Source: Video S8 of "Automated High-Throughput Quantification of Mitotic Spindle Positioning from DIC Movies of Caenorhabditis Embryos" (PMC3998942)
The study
The authors wrote ACT, an ImageJ macro that follows the two centrosomes (spindle poles) of one-cell nematode embryos in plain DIC movies, without fluorescent markers. It searches each frame for a smooth circular region among the granular cytoplasm.

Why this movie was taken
It is an example of the macro's output, run on the raw movie Video S7, a wild-type Caenorhabditis briggsae embryo (strain JU1018). Single DIC view, no fluorescence; anterior is left. Overlays are drawn by the macro: cyan for the anterior centrosome, magenta for the posterior. Circles are scanning circles (SC), larger squares are search windows, small filled rectangles appear to be boundary boxes (BB); SC and BB values are printed at the start. Coordinates and the centrosome-to-centrosome distance (black line) are in µm. The meaning of the yellow marks is not stated. Images were taken every 0.5 s; the printed clock runs from 72 to 269 s. Acquisition was at 0.129 µm per pixel. Many frames in the file are repeats.

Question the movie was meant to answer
How do the positions of the two centrosomes change over time in this embryo, and do the overlaid marks stay on them?

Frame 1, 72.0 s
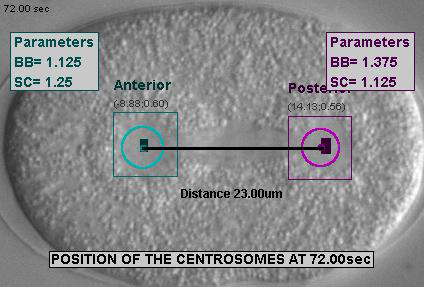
This *C. briggsae* zygote is in its first mitosis. In the related *C. elegans*, the two centrosomes nucleate the spindle and also send astral microtubules to the cortex, where dynein anchored by GPR-1/2 and LIN-5 pulls on them. PAR polarity makes the posterior pull stronger, so the spindle shifts off-centre and the division yields a larger anterior and a smaller posterior cell. The poles may also rock across the axis as the opposing pulls alternate. Tracking both centrosomes therefore reads out the balance of forces, here without labels: yolk granules scatter in DIC, whereas centrosomes and spindle exclude them and look smooth.

The cell is still undivided, with at most a shallow dent beginning in one lateral cortex, and a smooth, elongated, granule-free zone lies between the marked poles, consistent with an assembled spindle rather than a round nucleus. The spindle lies along the anterior–posterior axis: both poles have nearly the same transverse position (0.60 and 0.56 µm). Their midpoint is about 2.6 µm posterior of the origin, which lies at the cell centre, so the spindle is already displaced. The 23.00 µm separation is long for metaphase by *C. elegans* standards and, with the cortical dent, suggests that anaphase elongation is under way, although chromosomes cannot be resolved.

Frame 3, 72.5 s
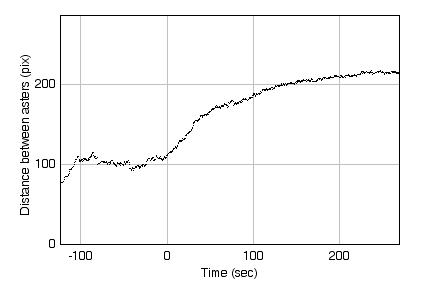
The distance plot, which replaces the embryo here, settles the earlier doubt: at 72 s this spindle is well into anaphase elongation. The trace reads about 178 pixels, matching the 23.00 µm printed on the embryo (0.129 µm per pixel).

The trace begins about 120 s before time zero by climbing from 10 to 14 µm within roughly 20 s. So straight a climb could be poles moving apart, but it could equally be a mark travelling to its centrosome, which distance alone cannot decide. The separation then holds near 12–14 µm for about 100 s, as expected when metaphase sister cohesion resists outward pull. Small steps within this plateau may be tracking jumps.

From time zero, presumably anaphase onset, the poles parted at about 0.17 µm/s for some 35 s, then more slowly, levelling near 28 µm by 230 s. Loss of cohesion probably lets cortical dynein pull the poles apart, while the central spindle and shortening distance to the cortex may slow them. Distance alone cannot reveal rocking or which pole moved more.

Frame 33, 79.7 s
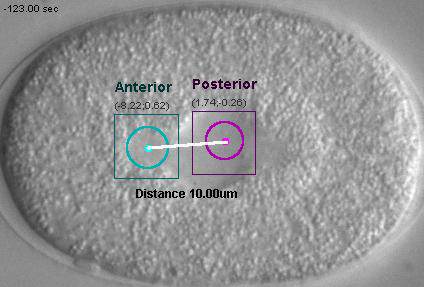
The cell is before or just entering metaphase (printed clock −123 s): a smooth, rounded area about 10 µm across, probably the nucleus or just-disassembling nuclear region, lies between the centrosomes. The posterior mark sits inside it, while another smooth patch just posterior is probably the true centrosome. The two centrosomes are then already about 15 µm apart, and the initial 10-to-14 µm rise in the plot is the mark crossing to its centrosome: the posterior trace ramps straight at about 0.26 µm/s, one pixel per image, while the anterior barely moves.

The position plots then show which pole moved. From time zero the posterior pole travels between 5 and 6 µm posteriorly in 35–40 s, while the anterior one hardly shifts, then moves anteriorly until about 140 s. The spindle therefore elongates asymmetrically and its midpoint ends more posterior, as expected if posterior cortical pulling dominates. Between roughly 50 and 110 s the poles swing transversely in opposite directions: the spindle rocks, probably as opposing cortical dynein pulls alternate, then settles as these forces wane or elongation constrains it.

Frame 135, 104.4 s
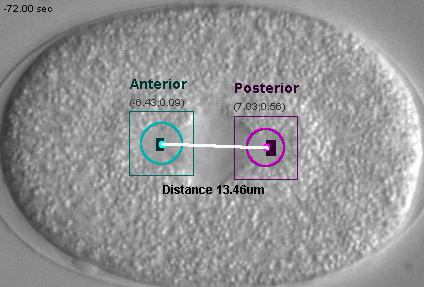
The spindle is probably assembling and entering metaphase while its poles stay a nearly fixed distance apart. By the printed clock, the posterior mark leaves the smooth nuclear region, meets the smooth patch behind it near −106 s and stops its straight run at about −103 s, supporting the view that the early rise in separation is the tracker finding the centrosome. From then to −72 s the marks mostly stay 13–14.4 µm apart, probably because outward pulls are balanced by cohesive chromosomes and spindle microtubules.

Between the poles, the rounded clear area narrows into a lozenge lying across the axis. This suggests that the nucleus has given way to a spindle, although neither envelope breakdown nor chromosomes can be resolved.

The midpoint drifts posteriorly by about 0.8 µm after −105 s. Both outer ends of the smooth zone shift the same way by about half a micrometre or more, so this is probably real displacement before anaphase, as in *C. elegans*. It starts slightly anterior of the cell centre, which fits the prophase overcentration described in *C. briggsae* (PMC5794175). Transverse shifts are small and largely shared, so the spindle is not yet rocking.

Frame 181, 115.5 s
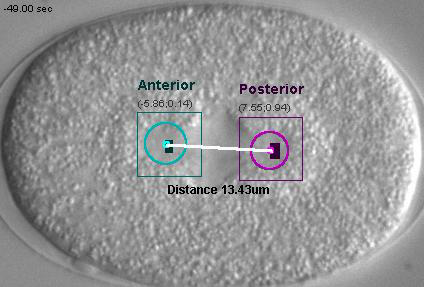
The spindle moves posteriorly as a unit, which strengthens the earlier, tentative reading of displacement before anaphase. From −72 to −49 s the anterior pole moves about 0.57 µm and the posterior pole about 0.52 µm toward the posterior, so the midpoint goes from 0.30 to 0.85 µm. Nearly all of this comes after −65 s, at roughly 0.04 µm/s.

The poles stay 13.0–13.5 µm apart, with the smooth band still between them. A net posterior pull, probably from cortical dynein, would shift the spindle this way while cohesive chromosomes and spindle microtubules resist stretching; pushing from the anterior cortex cannot be excluded.

The transverse positions only jitter, so the spindle is not rocking. Earlier work on *C. elegans* and *C. briggsae* linked the start of rocking to the posterior centrosome reaching about 70% of embryo length. Here it is near 64%, consistent with its later onset in the plots.

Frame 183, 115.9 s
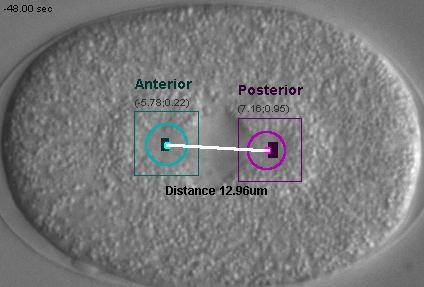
The spindle does not visibly change in this one second of printed time: the smooth band between the poles keeps its place and shape, as expected of a spindle held in metaphase by cohesive chromosomes. The posterior mark steps 0.39 µm, three pixels, toward the anterior while the anterior mark moves only 0.08 µm, so the measured separation falls from 13.43 to 12.96 µm. A real shortening at nearly 0.5 µm/s would be faster than the anaphase elongation seen in the plots, and the granules around the pole show no matching shift. The step is therefore probably an error in placing the centre of a centrosome whose smooth region has a vague edge.

Steps of this size limit what a single image can say about displacement, but the midpoint, at 0.69 µm, is still posterior of its −72 s position, so slow movement of the whole spindle remains the better reading.

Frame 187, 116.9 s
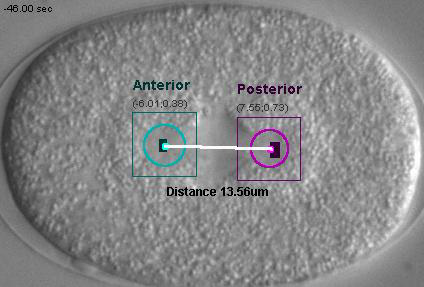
The spindle is still held at metaphase length over these two seconds: the smooth band between the poles keeps its place and flattened shape. The measured separation rises from 12.96 to 13.56 µm, but mostly because the posterior mark returns to 7.55 µm, exactly where it was at −49 s. A dip and recovery within three seconds, without matching movement of the band, supports the view that the tracker misplaced this centrosome. Anaphase has not visibly begun.

Relative to −72 s, the anterior and posterior poles now lie about 0.42 and 0.52 µm further posterior, with the midpoint at 0.77 µm. Slow displacement of the whole spindle, probably under a net posterior cortical pull, remains the better reading, although the shift barely exceeds the tracking error.

The poles' transverse offset shrinks from 0.73 to 0.35 µm, a change of under 2° in spindle angle and too small and brief to count as rocking.

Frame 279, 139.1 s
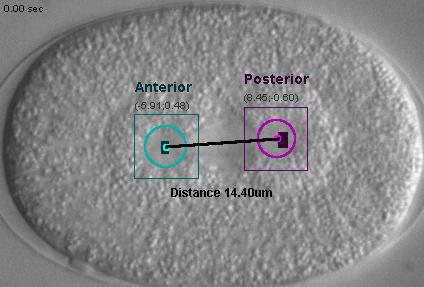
The spindle is being displaced posteriorly before its fast elongation, probably by a net posterior pull from cortical dynein. From −46 to 0 s the midpoint goes from 0.77 to 1.27 µm. The posterior pole leads, reaching 8.45 µm after steady advances from −31 s, while the anterior pole ends about where it started.

The posterior mark's dip to 6.1–6.3 µm between −39 and −31 s is probably mostly tracking error, because the smooth band stays in place, so the rate of recovery from it overstates the spindle's speed.

Separation grows only from 13.50 to 14.40 µm in the last 23 s, about 0.04 µm/s against 0.17 µm/s after zero. Cohesion therefore probably still resists the pulls. The macro redraws its line at zero, which fits anaphase onset as its reference, but chromatid separation is not resolved.

The poles also move transversely in opposite directions over the last 7 s, tilting the spindle from about 1° to 4°. This exceeds earlier jitter, but one tilt is not yet rocking; the posterior pole is near 66% of embryo length.

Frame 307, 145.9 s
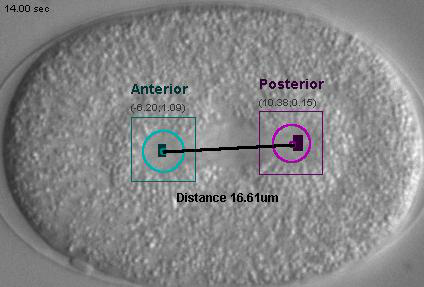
The spindle has entered fast elongation, which supports time zero as anaphase onset. Separation grows from 14.40 to 16.61 µm in 14 s, about 0.16 µm/s and roughly four times the preceding rate. The smooth zone between the poles lengthens with them, so this is not just mark jitter. Loss of cohesion has probably released the poles to outward pulling, although separating chromatids remain unresolved.

The posterior pole makes almost all of this movement: it advances 1.93 µm, while the anterior pole retreats only 0.29 µm, nearly all in the last 3 s. The midpoint therefore shifts from 1.27 to 2.09 µm, as expected if posterior cortical dynein pulls harder. Granule rows radiating from the posterior pole probably follow the astral microtubules that carry this force.

Both poles also drift 0.6–0.75 µm to the same side, mostly after 7 s, while tilt falls from about 4° to 3°. The earlier tilt did not begin antiphase rocking, but the posterior pole is now near 70% of embryo length, the position linked to its onset.

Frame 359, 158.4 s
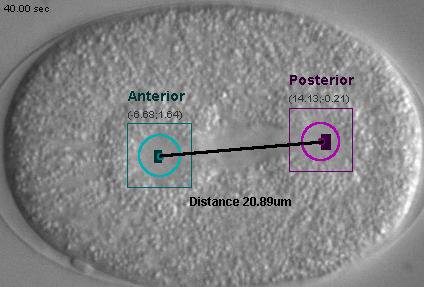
The spindle keeps elongating because the posterior pole is still pulled outward, probably by cortical dynein acting on its astral microtubules. From 14 to 40 s separation grows from 16.61 to 20.89 µm, about 0.16 µm/s, and the smooth zone between the poles stretches with it. The posterior pole supplies most of this, advancing 3.75 µm, while the anterior pole's net retreat of 0.48 µm is about the size of the tracking error. The midpoint therefore moves from 2.09 to 3.73 µm, strengthening the unequal-pull reading. The granule-free zones around both centrosomes also enlarge, from about 5 µm to 6–7 µm across, probably as the asters grow.

The posterior pole also swings about 1.15 µm sideways by 23 s, then returns most of the way by 40 s. The spindle's tilt rises from about 3° to 7° and falls to 5°, without crossing the axis. This swing, beginning as the pole passed 70% of embryo length, may be the start of rocking, but the anterior pole does not yet swing in antiphase. The posterior pole is now near 76% of embryo length, and no furrow is visible.

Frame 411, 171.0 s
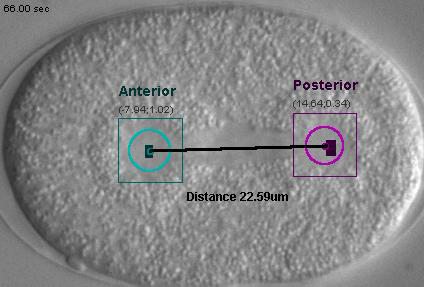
Anaphase elongation is slowing, and the anterior pole now does most of the moving. From 40 to 66 s separation grows from 20.89 to 22.59 µm, about 0.065 µm/s against 0.16 µm/s before. The anterior pole retreats 1.26 µm, while the posterior pole gains only 0.51 µm, reaching about 77% of embryo length. The midpoint therefore slips back from 3.73 to 3.35 µm. Posterior pulling has probably come close to balance as that pole nears the cortex, while anterior dynein still pulls and the central spindle may brake separation.

The spindle also begins to rock: its tilt falls from about 5° to 2° by 53 s, returns to 5° by 61 s, then drops to 2°, one cycle in roughly 20 s. The poles move oppositely in the first and last phases, but the anterior pole makes most of the middle swing, so antiphase is only partial. Alternating cortical pulls probably drive this. The tilt never reverses, and no furrow is visible.

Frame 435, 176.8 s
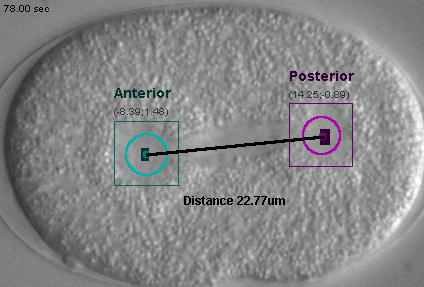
The spindle is now rocking in clear antiphase, strengthening the alternating-pull reading. From 66 to 70 s the poles move 0.58 µm in opposite transverse directions, carrying the tilt from about 2° through the axis to −1°. They then reverse to reach 6° by 78 s, the posterior pole swinging 1.8 µm and the anterior 1.0 µm, with the smooth zone tilting with them. The near alignment at 72 s in my first note was therefore a passing moment in a swing. Successive tilt minima about 17 s apart suggest an oscillation, probably as cortical dynein alternately gains and loses hold of astral microtubules, with a wider swing where posterior pulling is stronger.

Separation rises to 23.42 µm but ends at 22.77, so net elongation is within tracking error.

One lateral cortex now dents shallowly, level with the spindle midpoint about 3 µm posterior of centre. This is probably an early, one-sided cleavage furrow, positioned for a smaller posterior daughter.

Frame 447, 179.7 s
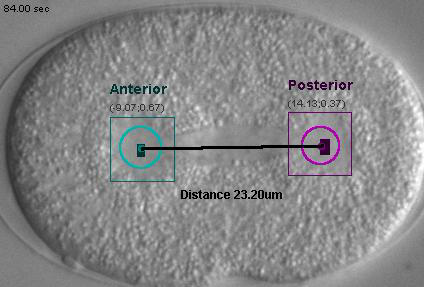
The spindle swings back toward the axis, which supports the view that rocking is a sustained oscillation. From 78 to 84 s the posterior pole crosses 1.26 µm sideways and the anterior pole 0.81 µm the opposite way, cutting the tilt from about 6° to under 1°, with the smooth zone levelling between them. The posterior pole starts slowly and does most of its travel after 81 s, while the anterior pole moves mainly before then, so the two are opposed but not perfectly in step. Slow motion at the turning point and faster motion near the axis suits alternating cortical pulls acting against centring forces, probably from microtubules.

The anterior pole also retreats 0.68 µm, so the midpoint slips from 2.93 to 2.53 µm, consistent with continued anterior pulling. Separation rises to 23.20 µm, still below its earlier 23.42, so elongation remains unproven.

The one-sided cortical dent persists without clear deepening, and the opposite cortex stays smooth.

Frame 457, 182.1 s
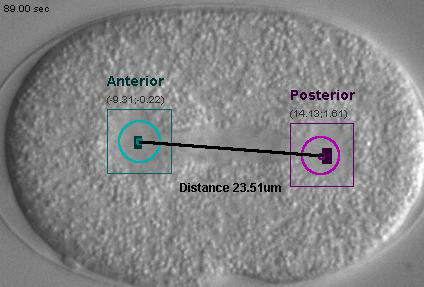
The spindle swings straight through the axis and out to the other side, the continuous crossing expected of a sustained oscillation. From 84 to 89 s the posterior pole moves another 1.24 µm in the direction it has been travelling since 78 s, and the anterior pole 0.89 µm the opposite way. The tilt therefore goes from just under 1° on the earlier side to about 4.5° on the opposite side, with the posterior end of the smooth zone following its pole. The posterior pole is fastest just after crossing the axis, at 0.3–0.4 µm/s, then slows to about 0.15 µm/s. This suggests that dynein on one side is pulling while centring forces build against it, although neither is visible.

Since 78 s the posterior pole has crossed 2.5 µm and the anterior pole 1.7 µm, the widest swing so far and the largest for the posterior pole, as expected if pulling is stronger there. The tilt now reaches 6° to one side and at least 4.5° to the other, so the rocking is roughly centred on the axis. Eleven seconds have passed since the last extreme without a reversal, so a full cycle probably takes about 20 s.

Separation reaches 23.51 µm, barely above its earlier peak, so elongation is still slow. The one-sided furrow persists and deepens only slowly.

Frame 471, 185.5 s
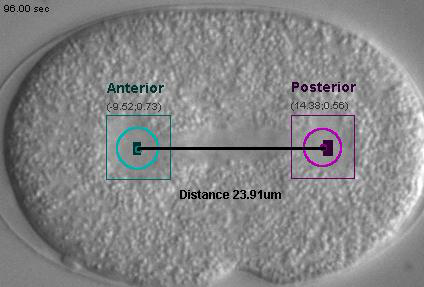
The spindle reaches its turning point on the new side and swings back to the axis, so rocking continues. Tilt peaks near 4.7° at 90 s, on the side opposite to the 6° extreme at 78 s, and by 96 s the spindle is just across the axis again, with the smooth zone levelling too. Both poles are fastest between 91 and 95 s, at about 0.2 µm/s in opposite directions. The return takes the posterior pole about 1.0 µm and the anterior pole about 1.1 µm, so the posterior swing no longer clearly exceeds the anterior one.

The 12 s between the opposite extremes is half a cycle, and the last extreme on this side came near 70 s, so the period is about 20 s. That is slightly slower than the fastest rocking reported in a survey of nematodes, one cycle per 16 s in another *C. briggsae* strain (PMC5794175).

The furrow now clearly ingresses on one side: the dent sharpens into a notch about 3.4 µm posterior of centre, while the opposite cortex stays smooth. A contractile actomyosin ring probably drives this; in *C. elegans*, anillin and septins promote such one-sided ingression (PMC12013513).

Separation reaches 23.91 µm only through a final jump of tracking-error size.

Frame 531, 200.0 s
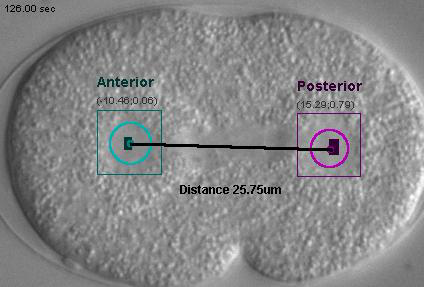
Rocking dies away in one last weak swing while the spindle resumes slow elongation. The tilt reaches only about 2° near 100 s, on the same side as the 6° extreme at 78 s, mainly because the anterior pole swings, and after 105 s it stays within about 1° apart from isolated jumps. The posterior mark steps 0.8 µm sideways and back near 118 and 123 s, but its smooth region does not follow, so these are tracking errors. Successive extremes of about 6°, 5° and 2° on alternating sides look like a damped oscillation: lateral pulls have probably weakened, or the long spindle now resists turning.

Separation rises from 23.91 to 25.75 µm, about 0.06 µm/s, so the jump at 96 s probably did begin real lengthening. The poles contribute almost equally (about 0.9 µm each), leaving the midpoint near 2.4 µm; the posterior pole stops after 116 s while the anterior continues. Outward pulling therefore now looks balanced, although sliding in the central spindle could contribute.

The one-sided furrow deepens into a cleft, its tip advancing roughly 3 µm. The opposite cortex flattens and begins to dent after about 105 s, so contraction, probably by an actomyosin ring, now shapes both sides unequally, posterior of centre.

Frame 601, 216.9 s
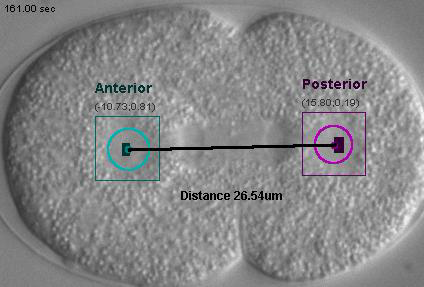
The zygote is now constricting from both sides while its spindle nears full length and its chromosomes probably enter telophase. On the leading side, the broad cleft becomes a narrow, thin-lined furrow as the two daughter surfaces come together, and its tip advances about 4 µm toward the spindle. The opposite cortex deepens from a shallow dent into a sharp notch, mostly after 137 s. An actomyosin ring closing off-centre would produce this unequal ingression. No partition crosses the smooth midzone, so cytokinesis is incomplete. The furrow lies roughly 3.7 µm posterior of the cell centre, defining a smaller posterior daughter.

From about 140 s a narrow, sharp-edged plate roughly 4 µm tall stands out at each end of the midzone, some 8 µm inward of each pole. These plates are probably the separated chromosome sets beginning to re-form nuclei, although DIC shows neither chromatin nor envelope.

Separation rises only from 25.75 to 26.54 µm, about 0.02 µm/s against 0.06 before, suggesting that outward pulls are weakening or meeting more resistance. The posterior pole contributes 0.51 µm and the anterior 0.27 µm, so its earlier stop was only a pause. Tilt stays within 2° of the axis without regular swings, supporting the end of rocking.

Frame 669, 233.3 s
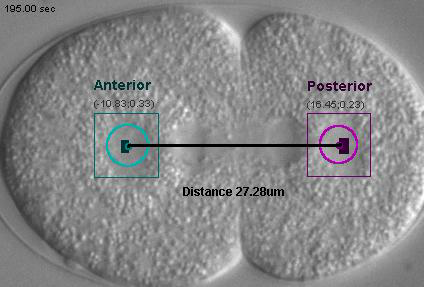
The zygote keeps dividing, and the lagging side of the furrow now makes most of the progress. Its open notch narrows into a thin boundary as the two daughter surfaces meet, extending 4–5 µm inward, mainly after 173 s. The leading furrow still advances by about 3 µm, but mostly before then, slowing as it nears the dense spindle midzone. Closure is becoming more even, perhaps because actomyosin contraction continues on the lagging side while the midzone hinders the leading edge. No partition crosses that smooth midzone, so cytokinesis remains incomplete. The furrow stays about 3.8 µm posterior of centre, preserving the unequal division.

The smooth plates at the ends of the midzone thicken into lens-shaped patches and become taller, from about 4 to 4.6 µm in the anterior and from about 4.8 to 5.8 µm in the posterior, as expected of re-forming nuclei.

Separation holds near 26.5 µm until 173 s, then reaches 27.28 µm. The posterior pole supplies almost all of this, moving about 0.6 µm between 173 and 183 s and then stalling near 80% of embryo length; the anterior pole's 0.10 µm is within tracking error. This suggests a weak residual posterior pull, though central-spindle sliding may contribute. Tilt stays below about 2°, so rocking has not resumed.

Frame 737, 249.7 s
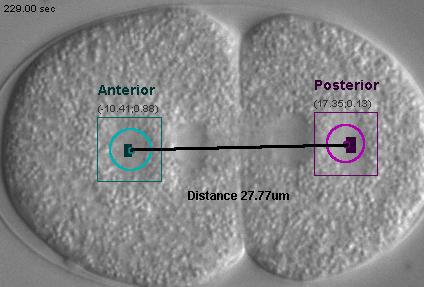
The two forming daughters are now almost separated, and their nuclei are probably growing. The thin boundary extends inward from both sides to the edges of the midzone, and by 229 s a faint line may enter it, although a complete partition is not resolved. The once continuous smooth zone becomes more granular in the middle, leaving a clearer patch on the inner side of each pole. This suggests that the central spindle is being compacted as the actomyosin ring closes. The patches reach about 6 µm in height, as decondensing chromatin with re-forming envelopes would, which DIC cannot show directly. The smooth zones around the centrosomes shrink from about 7 to 6 µm across, consistent with the centrosome disassembly known at mitotic exit in *C. elegans* (PMC13643532).

Separation rises only from 27.28 to 27.77 µm. The posterior pole pauses until 207 s, then advances 0.90 µm to about 82% of embryo length, so the stall in my last note was temporary. The anterior pole shifts 0.42 µm posteriorly, and the outer end of its smooth zone moves the same way, so this small drift may be real. Residual posterior pulling on the posterior centrosome is likely; central-spindle sliding should matter less as the midzone narrows. Tilt stays below about 2°.

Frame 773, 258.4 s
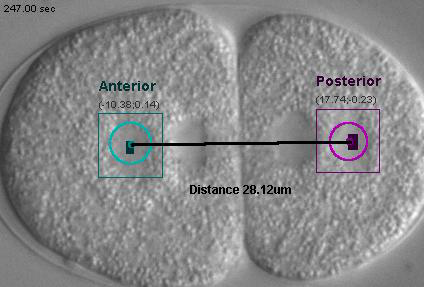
The furrow closes across the former midzone while the two daughters re-form their nuclei and dismantle the spindle between them. The boundary advances from both sides and can be followed faintly through the axis by about 240 s. Furrow closure is therefore probably complete or nearly so; abscission cannot be judged.

Granules increasingly occupy the former midzone, so the clear patch on the inner side of each pole becomes better defined. Both patches stay about 6 µm tall, and the anterior one keeps its outer edge, so there is little further growth here. A granule-free region with a sharp outline strengthens the nuclear reading, although DIC shows neither envelope nor chromatin.

Elongation has almost ended: separation rises from 27.77 to 28.12 µm, through a late 0.39 µm posterior-pole advance that is within tracking error. The poles drift 0.74 and 0.36 µm to the same side, so this is not antiphase rocking, and the tilt stays below 2°. Cortical pulls have probably weakened or come into balance.

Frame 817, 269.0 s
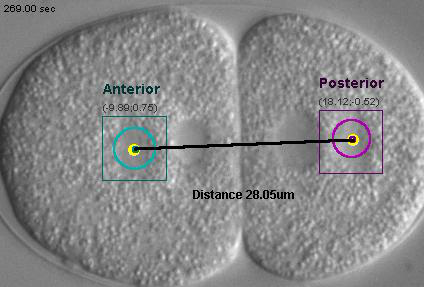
The embryo has essentially finished dividing into a larger anterior daughter (AB) and a smaller posterior one (P1), and elongation has stopped. From 247 to 269 s the separation stays between about 27.6 and 28.1 µm, so outward pulling on the centrosomes has probably ceased or is balanced. Tilt stays below 3° without regular swings.

The posterior mark wavers between 17.61 and 17.87 µm until 265 s and then creeps to 18.12 µm, while the anterior mark drifts about 0.5 µm posteriorly. Both changes are close to the tracking error, but because they go the same way the separation hardly changes; any real movement is a slight shared drift toward the posterior, not renewed pulling apart.

Each clear patch, probably a re-forming nucleus, persists on the inner side of its centrosome without clear further growth. Granules fill the space between the patches, and the boundary is easier to follow across the former midzone, supporting furrow closure; abscission remains unresolved. The marks still sit in fairly smooth regions just outside the nuclei, where centrosomes are expected.

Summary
Cortical dynein, known from *C. elegans*, probably pulls on astral microtubules from both centrosomes, more strongly at the posterior. This would move the spindle off-centre and make the division unequal.

From about −103 to 0 s (printed clock, zero presumably anaphase onset), the poles stayed mostly 13–14.4 µm apart while the spindle midpoint drifted nearly 2 µm posteriorly, starting slightly anterior of centre. From 0 to 40 s the spindle elongated at about 0.16 µm/s to 20.9 µm, almost entirely through the posterior pole. Elongation then slowed and the anterior pole retreated. Partial rocking became clear antiphase by 66–96 s, with a period of about 20 s. Its widest swing, from 6° on one side to nearly 5° on the other, ran from 78 to 90 s. It had largely died away by 105 s.

A furrow dented one side by about 72 s and the other after about 105 s. Two smooth plates, probably re-forming nuclei, appeared from about 140 s and grew to about 6 µm tall by 229 s. The furrow's two sides met near 240 s. By 269 s a boundary separated a larger anterior daughter from a smaller posterior one, and separation had levelled near 28 µm.

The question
The movie answers this well for the large movements: nearly constant separation (12.96 µm at −48 s), rapid posterior-led elongation (22.59 µm at 66 s), antiphase rocking (66–96 s), then a plateau (28.05 µm at 269 s). In the raw input movie, the smooth zones around and between the poles elongate and rock the same way, so these movements are not made by the tracker.

The marks mostly stay in plausible centrosomal regions, but not always. At −123 s the posterior mark sat in the nuclear region and ran one pixel per image to its probable centrosome, arriving at about −103 s, while that centrosome itself hardly moved. It dipped without any matching movement at −39 to −31 s, and jumped for a second at about 118 and 123 s. Changes below about 0.5 µm are therefore unreliable, and no fluorescent marker confirms centrosome identity.

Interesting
1. One-sided furrowing. One cortex dented about 35 s before the other, and the lagging side caught up only after 170 s. In *C. elegans*, anillin, with septins, concentrates myosin at the leading edge (PMC12013513). The asymmetry is certain here, its cause unknown. Test: image myosin and deplete anillin or septins in *C. briggsae*.

2. Furrow and pole midpoint part company. The first dent formed about 3 µm posterior of centre, where the pole midpoint then was (2.6–3.0 µm at 70–78 s). The leading furrow then settled at 3.8 µm while the midpoint fell to about 2.4 µm (126 s). Its site may have been set early, or be held by the central spindle rather than the poles. The mismatch is moderately certain, its meaning speculative. Test: label the midzone and RhoA activity, and displace poles at defined times by laser ablation.

3. Rocking collapses quickly. Tilt extremes of about 6°, 5° and 2° on alternating sides (78, 90 and 100 s) show damping within roughly one cycle, while the furrow deepened. Lateral pulls may wane in late anaphase, or the longer spindle may resist turning; the link to furrowing may be coincidental. The damping is clear in this embryo, its cause uncertain. Test: track many embryos, and ablate astral microtubules or block furrowing during rocking.

